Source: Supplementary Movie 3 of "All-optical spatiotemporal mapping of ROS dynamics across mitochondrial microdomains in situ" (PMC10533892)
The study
The authors use light to make reactive oxygen species (ROS) in chosen mitochondrial compartments of living cultured cells, and record hydrogen peroxide there and elsewhere in the cell with a fluorescent biosensor.

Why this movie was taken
It belongs to the single-spot stimulation experiments, most likely in HEK293T cells (the cell line is not printed on the movie). The cell co-expresses two proteins targeted to the mitochondrial matrix. Left panel: HyPer7, a hydrogen peroxide sensor, in a purple-to-yellow intensity scale (with 488 nm excitation, brighter means more oxidised). Right panel: the same field, KillerRed in grey, a protein that produces superoxide when illuminated. The red circle marks the fixed spot targeted with 561 nm light; in this protocol a pulse lasts 5 s and follows a baseline of 1.5-3 min. How many pulses fall within this clip is not stated. Frames about 5 s apart; printed clock 00:00 to 10:55 (mm:ss). Scale bar 5 µm.

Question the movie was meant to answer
After ROS are generated at one spot, what happens over time to the HyPer7 signal and to the shape and position of mitochondria, near the spot and farther away?

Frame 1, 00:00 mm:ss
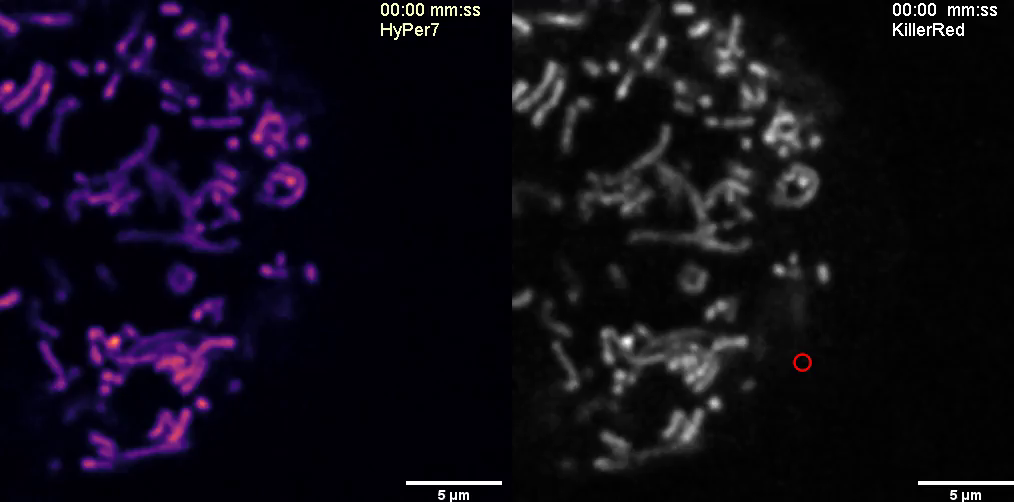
This cell's mitochondria carry two proteins in the matrix, the compartment enclosed by the inner membrane. KillerRed makes superoxide when illuminated; matrix superoxide dismutase normally converts superoxide to hydrogen peroxide, which peroxiredoxins and other peroxidases quickly remove. HyPer7 reports the balance by brightening as peroxide oxidises it. The experiment asks whether a local burst stays in the organelles that were hit or spreads, and whether mitochondria change shape or move through fission, fusion and transport.

At the start of the baseline the matrix looks comparatively reduced, with low to moderate HyPer7 signal in most organelles. This is single-excitation intensity, so it also follows sensor amount and organelle thickness: the brightest HyPer7 punctum, in the lower cluster, is bright in KillerRed too, so local protein density or overlap explains it at least as well as oxidation. The network is already mixed, with short rods and dots alongside longer branched tubules and several ring-like profiles. Fragments and rings therefore cannot later be blamed on the stimulus by themselves.

The target lies at the cell's edge, about 3 µm from the nearest clearly labelled mitochondria, with almost no KillerRed in focus inside it. Any ROS made there would probably have to come from out-of-focus mitochondria, stray light, or organelles that move in.

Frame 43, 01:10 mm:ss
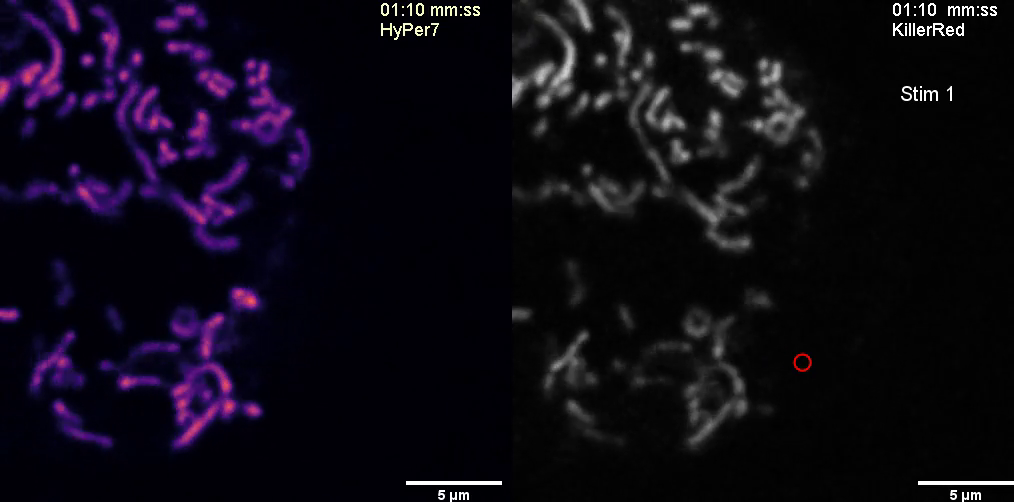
The first pulse has reached mitochondria beside the target, although none clearly fills the circle. Between 00:45 and 00:50, when "Stim 1" appears, KillerRed falls to about half in mitochondria 3-6 µm from the spot and to two-thirds at 6-9 µm, but by only about a tenth farther away. HyPer7 persists in those same organelles, so they have not simply left focus: KillerRed has been photobleached, which usually accompanies superoxide production. This favours scattered or out-of-focus 561 nm light as the route suggested earlier.

The peroxide response is weak. HyPer7 averaged over mitochondria 3-6 µm away changes by only about 2%, within its normal fluctuation; in another stimulated cell of this study, where the spot lay on mitochondria, it jumped by about half within one frame. Here only single organelles stand out: the rod at the cluster's tip shortens into a bright fragment at 00:55, and a compact fragment there is still bright at 01:10. Superoxide converted to peroxide could explain this, but so could shortening and overlap. Distant mitochondria show no comparable rise.

Remodelling was already brisk before the pulse: a peripheral ring opened into a hook by 00:10, and tubules regrouped. The later compact and branched shapes therefore cannot yet be attributed to ROS.

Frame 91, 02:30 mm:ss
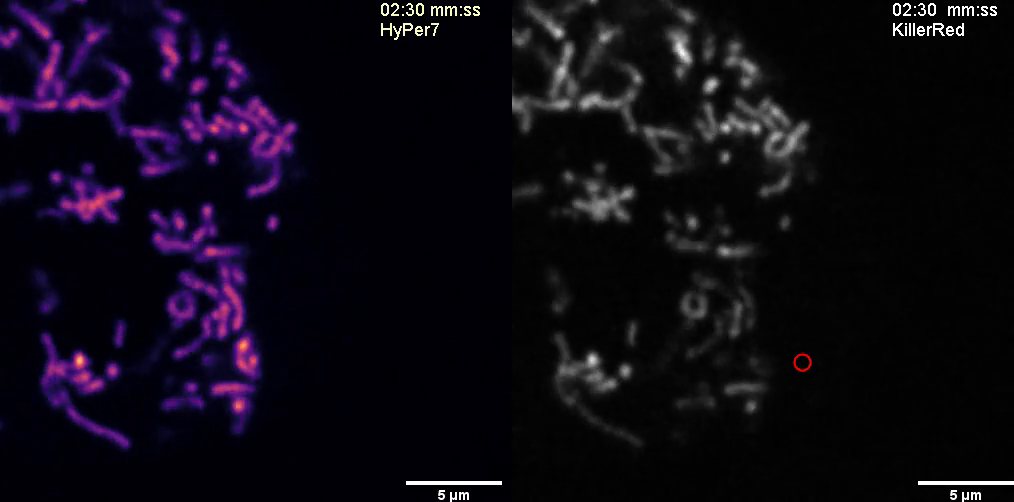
A few mitochondria nearest the target are HyPer7-bright, but the neighbourhood as a whole shows no lasting rise after the pulse. Along the adjacent cell edge, HyPer7 is strongest in short, compact organelles at 02:30, whose KillerRed is about a fifth of the level seen before the pulse. They may be the hardest-hit organelles and still oxidised, but rounding could add to the signal, and mitochondria 3-6 µm away average the same HyPer7 as at baseline. The bright dot in the far part of the lower cluster is bright in KillerRed too, so protein density or overlap may explain it.

Bleached KillerRed now acts as a tag for matrix mixing. A rod from the upper network separates by 01:20 and meets the dim lower group by 01:35, yet it remains brighter in KillerRed than the segment touching it. A shared matrix usually evens out within seconds, so this was probably contact without full fusion. That would limit exchange of matrix proteins, although smaller signals may still pass: in other work pH flashes cross between contiguous mitochondria without matrix protein exchange (PMC3981180).

Farther away, a long tubule curls into a loop and then reopens, while another group gathers into a knot without a clear network-wide HyPer7 rise. Motility therefore persists; ROS need not be driving it.

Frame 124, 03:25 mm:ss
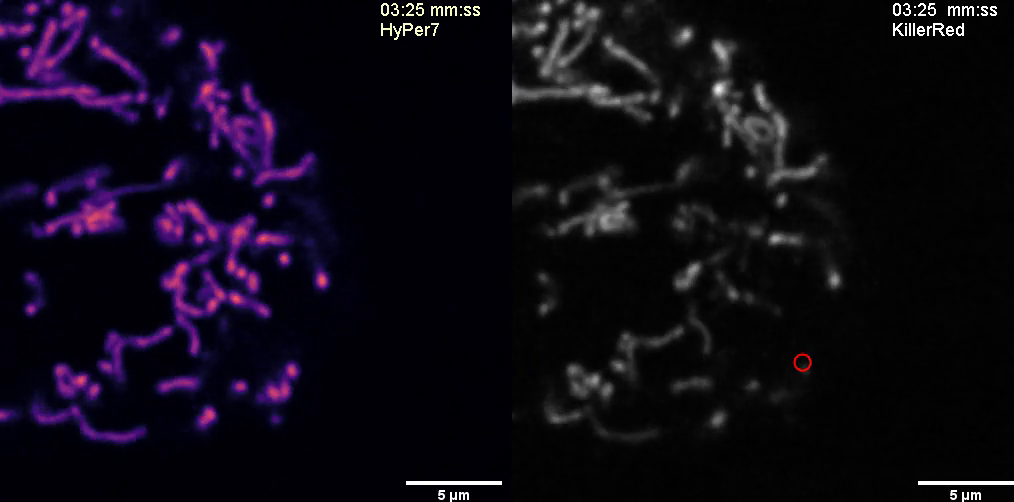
The HyPer7-bright mitochondria beside the target leave focus and others come into view farther out, so their falling signal is weak evidence of recovery. A bright rod fades into a blurred patch between 02:40 and 02:55, and a faint streak then runs toward the target. From 03:20 fragments with almost no KillerRed come into focus at the circle itself, about 2 µm beyond the earlier edge. If these are the same bleached organelles, their slightly lower HyPer7 may include some re-reduction by peroxiredoxins and thioredoxin, but in another stimulated cell of this study that took minutes, and a change of focus or shape would suffice. The bright dot in the lower cluster dims in both proteins, supporting overlap rather than oxidation.

The central mitochondria are regrouping. Their ring is intact until 02:55, then distorts and joins a branched cluster. Segments with similar HyPer7 still differ clearly in KillerRed, so much of this apparent network is probably contact without matrix mixing.

Farther away, a triangular loop opens into a straight tubule, and by 03:25 a thin tubule with a swollen tip spans from the knot, probably drawn out by microtubule motors. Such extension shows no collapse of transport.

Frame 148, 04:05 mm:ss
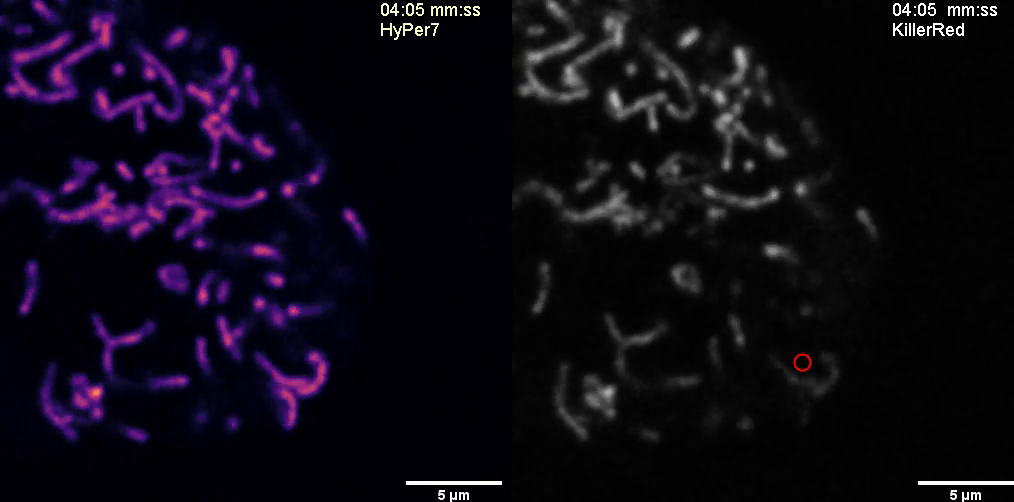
Mitochondria beside the target advance past it. The outermost ones lay about 1.6 µm short of the spot's centre at 03:15 and reach nearly 2 µm beyond it by 04:00, and one lies in the circle at 03:40-03:50. Outward transport, spreading of the cell edge or a shift in focus could each contribute. Short, KillerRed-poor mitochondria here give way to tubules by 03:45, and a hooked, branched form flanks the spot by 04:05. End-to-end fusion is plausible, but uniformly bleached partners cannot reveal mixing, and tubules may have entered focus. Their HyPer7 remains fairly high, especially where they bunch at 03:55, so lasting recovery is not evident.

The central mitochondria separate, supporting the reading that much of their apparent network was contact without fusion. The rod that kept more KillerRed than its neighbours pulls free by 03:45 and has a hollow centre by 03:50, becoming a small ring. In other work depolarised mitochondria can look like rings, although many are indented spheroids (PMC5762872), but this one's modest HyPer7 and retained KillerRed give little sign of a strong hit, and rings existed before the pulse.

Farther away, a straight tubule bends and meets the loosening knot. HyPer7 shows no network-wide rise, so oxidation has not visibly spread.

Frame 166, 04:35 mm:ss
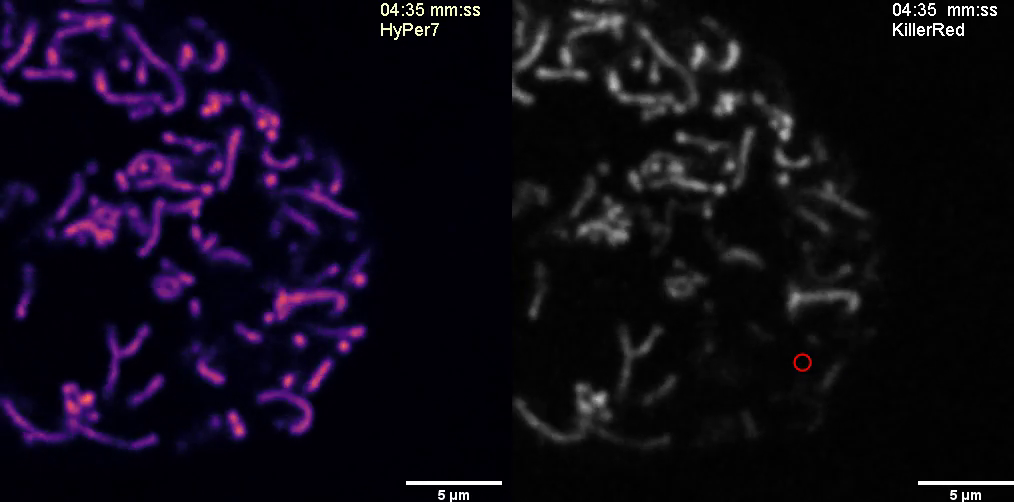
Mitochondria keep filling the cell edge beyond the target while HyPer7 shows no clear network-wide rise. By 04:30 the outermost ones lie about 3 µm past the spot, and the whole visible edge of the network is about 2.5 µm farther out than at the start. The hooked, branched form resolves by 04:20 into an edge rod and a curved tubule. The split could be fission or the parting of overlapping organelles. Both remain KillerRed-poor; the curved tubule's HyPer7 falls while the rod's stays fairly high, through uneven recovery or simply through loosening of the overlap.

Just above, a KillerRed-rich tubule arrives by travel or from another focal plane. At 04:30 it lies along a KillerRed-poor neighbour of similar HyPer7, again indicating contact without mixing. Its arrival puts less-bleached KillerRed closer to the spot for any later pulse.

Away from the target, the Y-shaped mitochondrion is still continuous with its foot at 04:10, but the foot is separate by 04:15 and stays so, making fission probable. Both pieces match in KillerRed, as expected of a formerly shared matrix. Nearby, a curved tubule joins a short rod from about 04:10 to form one long tubule; their similar KillerRed fits fusion but does not prove it.

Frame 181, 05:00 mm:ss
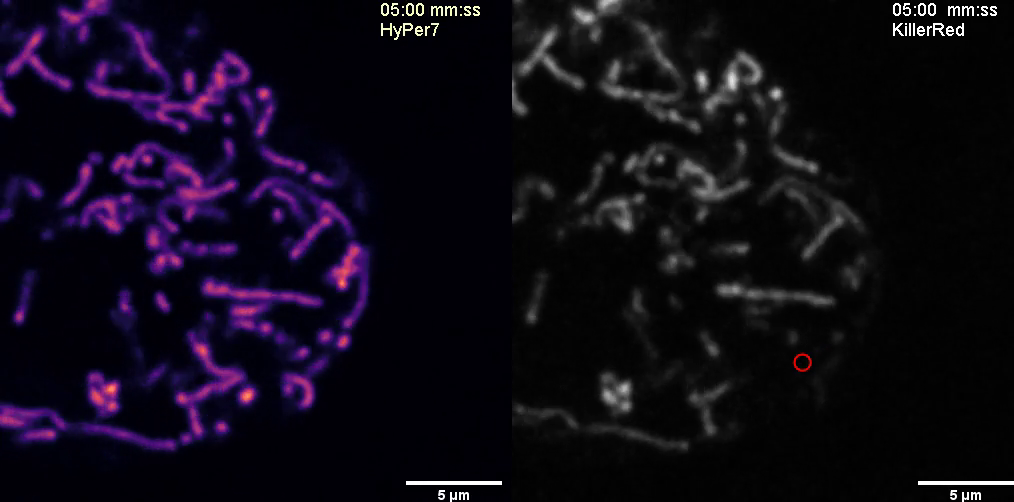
The KillerRed-rich tubule above the target separates from its KillerRed-poor neighbours without visibly sharing its matrix. Its hook straightens by 04:50 and the dim partners part from it by 05:00, yet it keeps most of its KillerRed. This again favours contact without fusion, and gives no sign that a new pulse has bleached this region.

Mitochondria beside the target remodel faster. The hooked, KillerRed-poor tubule briefly joins or overlaps the edge rod, then curls into an open ring by 05:00. Nearby, a HyPer7-bright bulb at a curved tubule's tip stands apart by 04:55 as a round, KillerRed-poor fragment, probably through fission. Its matrix may be more oxidised, but rounding could also concentrate the sensor. Organelles bunching at the cell edge brighten around 04:50-04:55, then partly dim as they loosen, so overlap is likely.

Farther away, the Y-shaped mitochondrion fades in both proteins, consistent with leaving focus, without a network-wide HyPer7 rise.

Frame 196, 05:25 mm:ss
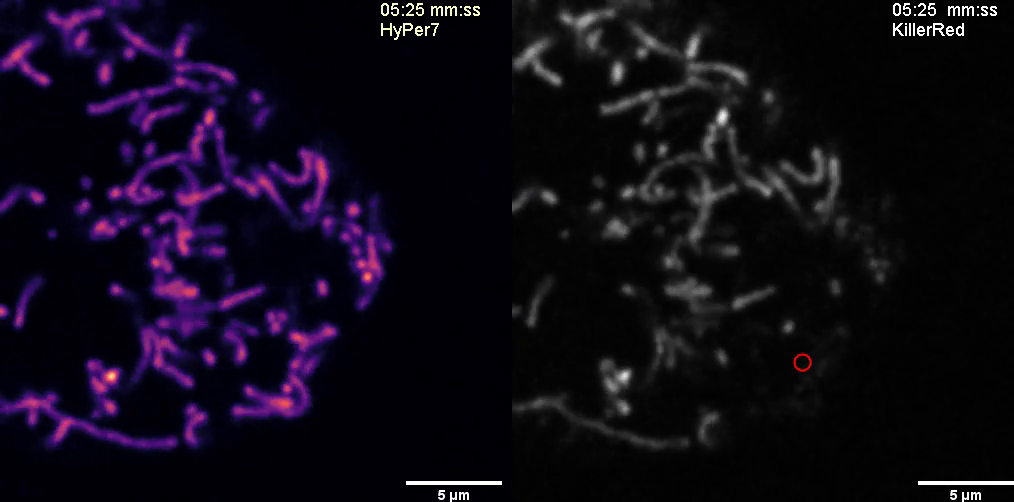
The most oxidised-looking fragment beside the target now looks more like a matter of shape than of ROS. The round mitochondrion stretches into a short rod from 05:05 to 05:15, and its HyPer7 loses its peak as it lengthens. It stays KillerRed-poor, so rounding probably concentrated the sensor, weakening my oxidation reading at 05:00. The neighbouring open ring uncurls, and by 05:20 tubules here meet end to end, then bunch at the cell edge. Fusion is possible, but their shared bleaching hides any mixing.

Above the target, the edge cluster resolves into a string of dots. HyPer7 is highest in the two that also keep the most KillerRed, one of them about as much as distant mitochondria, so protein density or overlap explains these peaks better than oxidation. Division or beading could explain the dots, as could simple dispersal.

The KillerRed-rich tubule above the target is now the long central rod. Its outer end draws back about 3 µm, taking its ROS source away from the spot; it thins near its middle by 05:20, and its outer part is nearly separate at 05:25, suggesting fission. Farther up, a second KillerRed-rich rod meets a curved neighbour. Distant HyPer7 shows no general rise.

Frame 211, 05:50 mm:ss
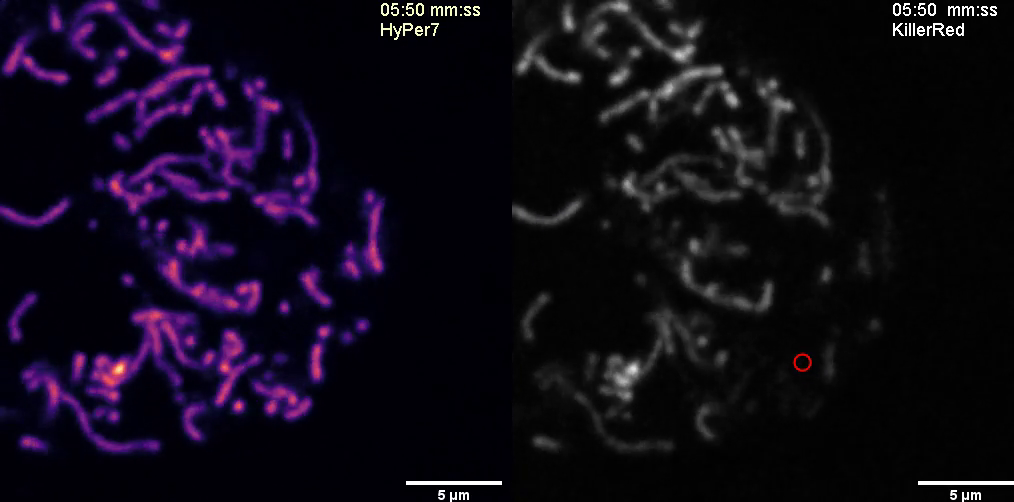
Mitochondria beside the target keep rearranging, and their HyPer7 peaks again follow crowding more than a lasting rise in peroxide. Above the target, the string of dots gathers into a loop at 05:35, then opens into a slender edge rod and a small neighbouring group by 05:45-05:50, without the earlier hot spots. Some dots may have fused, or were bends of tubules crossing the focal plane, so the division or beading I suggested at 05:25 is less likely. Nearer the spot, tubules meet in branched shapes at 05:40-05:45, then part into a rod and fragments.

The central rod did not divide as I suggested at 05:25: a faint link to the inner cluster persists, and by 05:40 they form one curved tubule with fairly even KillerRed, consistent with a continuous matrix.

Farther away, the KillerRed-rich hook gives way to a long, thin arc, probably through motor-driven stretching. Its HyPer7 stays modest, and retained KillerRed there gives no sign of a new pulse.

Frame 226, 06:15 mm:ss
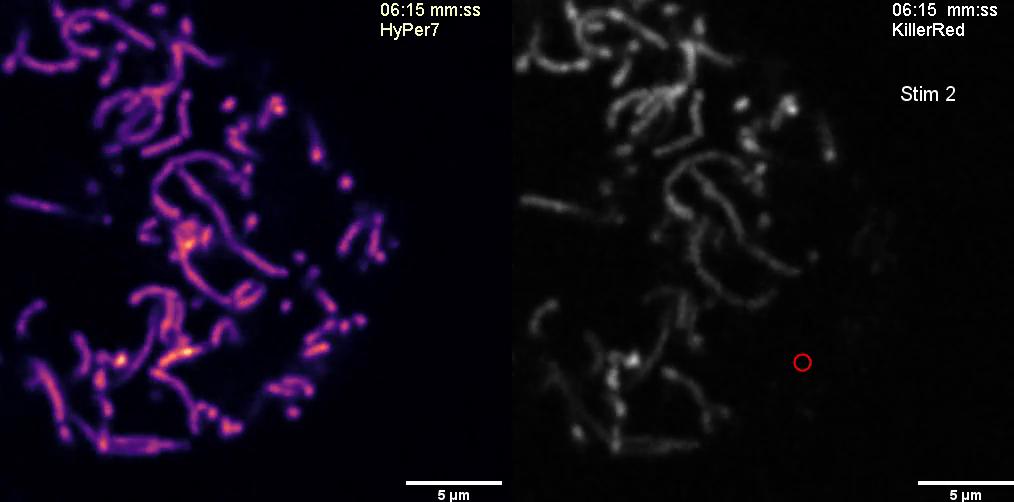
The second pulse has hit the mitochondria around the target, and its reach extends into the central network. When "Stim 2" appears at 05:55, KillerRed falls to about half at 3-6 µm from the spot and to two-thirds at 6-9 µm, including the central curved rod, and nearly vanishes at the adjacent cell edge. HyPer7 stays in those organelles, and the upper network loses only about a tenth. As before, this is bleaching that fades with distance. One HyPer7-bright, KillerRed-free dot lies inside the circle at 05:55 only.

HyPer7 rises sharply in the tip of a hooked, already KillerRed-poor mitochondrion between the spot and the lower inner cluster. It peaks at 06:00 and stays high as the tip stretches into a rod by 06:15, so matrix peroxide is a better explanation here than rounding, although overlap may add to it. Edge organelles flare more briefly; the brightest dot, at 06:10, is gone or dimmer by 06:15. Averaged over mitochondria 3-6 µm away, HyPer7 rises by only about 8%, barely above its normal fluctuation, and the upper network shows no general rise. The response is therefore patchy.

Above the spot, the slender edge rod breaks into dots by 06:00, then short rods appear, so beading is possible. Centrally, a tubule meets a bleached rod by 06:10 to form one long tubule; KillerRed now extends along it, suggesting fusion with matrix mixing.

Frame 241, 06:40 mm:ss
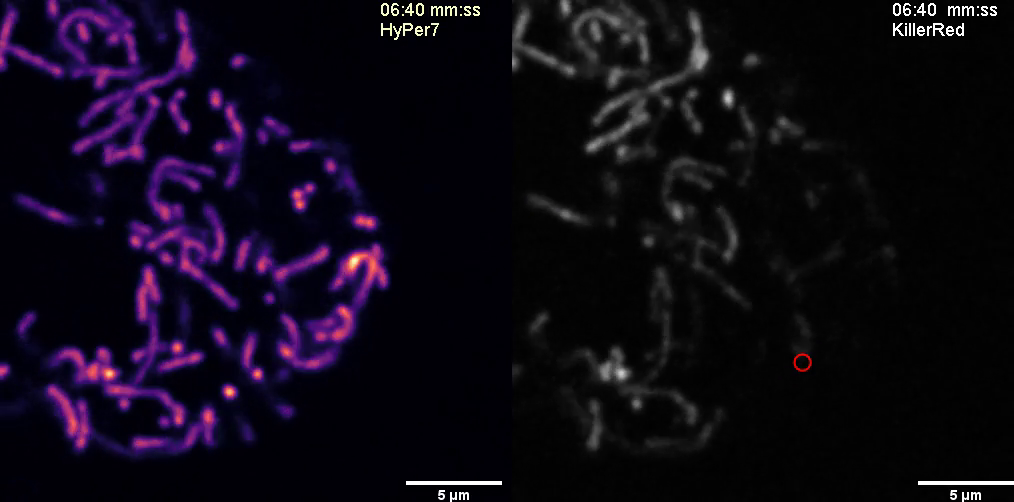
The inner mitochondrion most clearly brightened by the second pulse loses its high HyPer7 faster than re-reduction alone would predict. Its HyPer7 is still high at 06:20, then falls to a moderate level by 06:30-06:40. The organelle remains a rod and does not brighten again as it shortens, so length alone explains the fall poorly. Peroxidases and thioredoxin may contribute, but in another stimulated cell of this study half of the HyPer7 rise persisted for several minutes. Loosening of stacked tubules or a slight loss of focus probably helps here.

Beside the target, mitochondria bunch at 06:25, line the cell edge by 06:35, and form a bright hook farther up it by 06:40. Since HyPer7 peaks where they crowd, overlap may add to any oxidation. One tubule with faint residual KillerRed now reaches the spot, a weak ROS source for a later pulse.

The central tubule separates by 06:20 into an inner part richer in KillerRed and a poorer outer rod, weakening the matrix mixing I inferred at 06:15. A small loop opens, touches the outer rod by 06:25, then parts from its parent tubule; short rods lie there by 06:40, so fission is possible. Upper tubules extend without a general HyPer7 rise.

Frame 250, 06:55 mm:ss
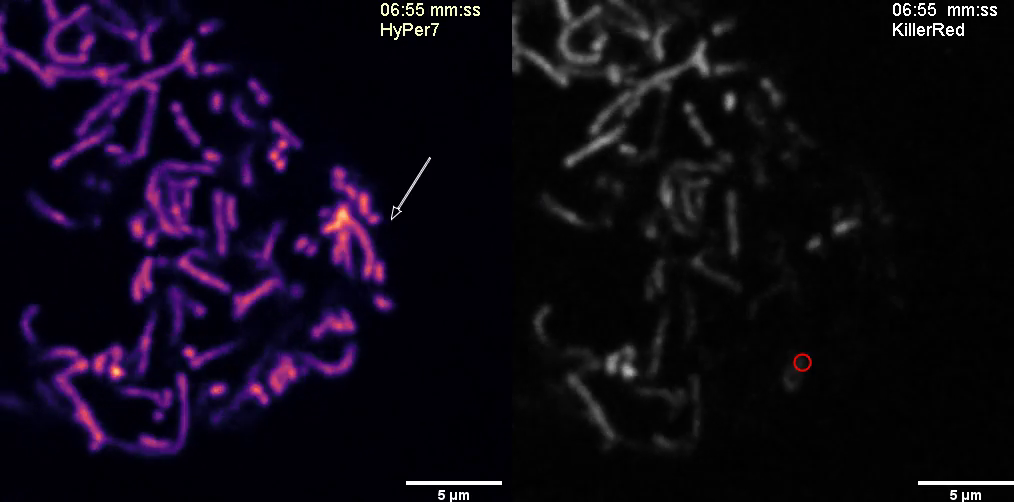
Mitochondria up the cell edge from the target gather into a tight group, which becomes the clearest HyPer7 hotspot about 45-60 s after the second pulse; the authors' arrow marks it from 06:45. The bright hook draws in rods and fragments by 06:50, then opens into a fan by 06:55, with HyPer7 peaking where tubules converge. The total HyPer7 of the area grows in step with the area the mitochondria occupy, so their arrival and overlap explain most of the hotspot, although single arms also outshine distant tubules and may be oxidised. The brightest point moves from about 6 to 8 µm from the spot between 06:40 and 06:55. Its organelles are mostly KillerRed-poor, so they may be bleached mitochondria on the move rather than a site that peroxide has reached by spreading.

Small KillerRed-rich fragments appear on its inner side at 06:50, by travel or from another focal plane. They remain distinct at 06:55, the outlying ones with modest HyPer7, suggesting contact without matrix sharing.

Beside the target, tubules part into an edge arc and a compact group with moderate HyPer7. The tubule with residual KillerRed passes just beyond the spot. Upper and lower networks still show no general HyPer7 rise.

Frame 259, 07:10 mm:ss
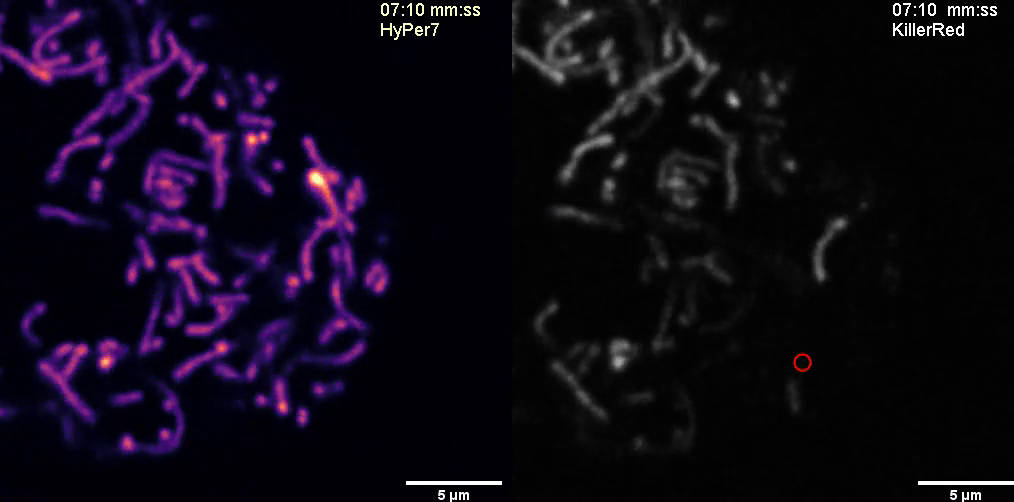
The hotspot on the cell edge condenses and travels, while the total HyPer7 of the edge group stays steady. As the fan opens, HyPer7 concentrates into one bulb by 07:00, and this stays the cell's brightest point through 07:10, about 75 s after the second pulse, while other arms spread away or dim. Because the summed signal does not rise, folding, swelling or tight overlap explains the peak better than newly made peroxide, although a matrix still oxidised from the pulse may add to it; the bulb also reaches the top of the display scale. It has almost no KillerRed, so it is probably a bleached organelle. It shifts about 2 µm farther from the target, showing that a high-HyPer7 mitochondrion can travel without free peroxide diffusing.

The KillerRed-rich fragments form one curved rod by 07:05, plausibly by end-to-end fusion. That rod is the hub's inner arm, yet KillerRed does not spread into the bulb, again suggesting contact without matrix mixing.

Below the hub, thin tubules stretch down the edge toward the mitochondria beside the target, which loosen with only moderate HyPer7. The distant network shows no general rise.

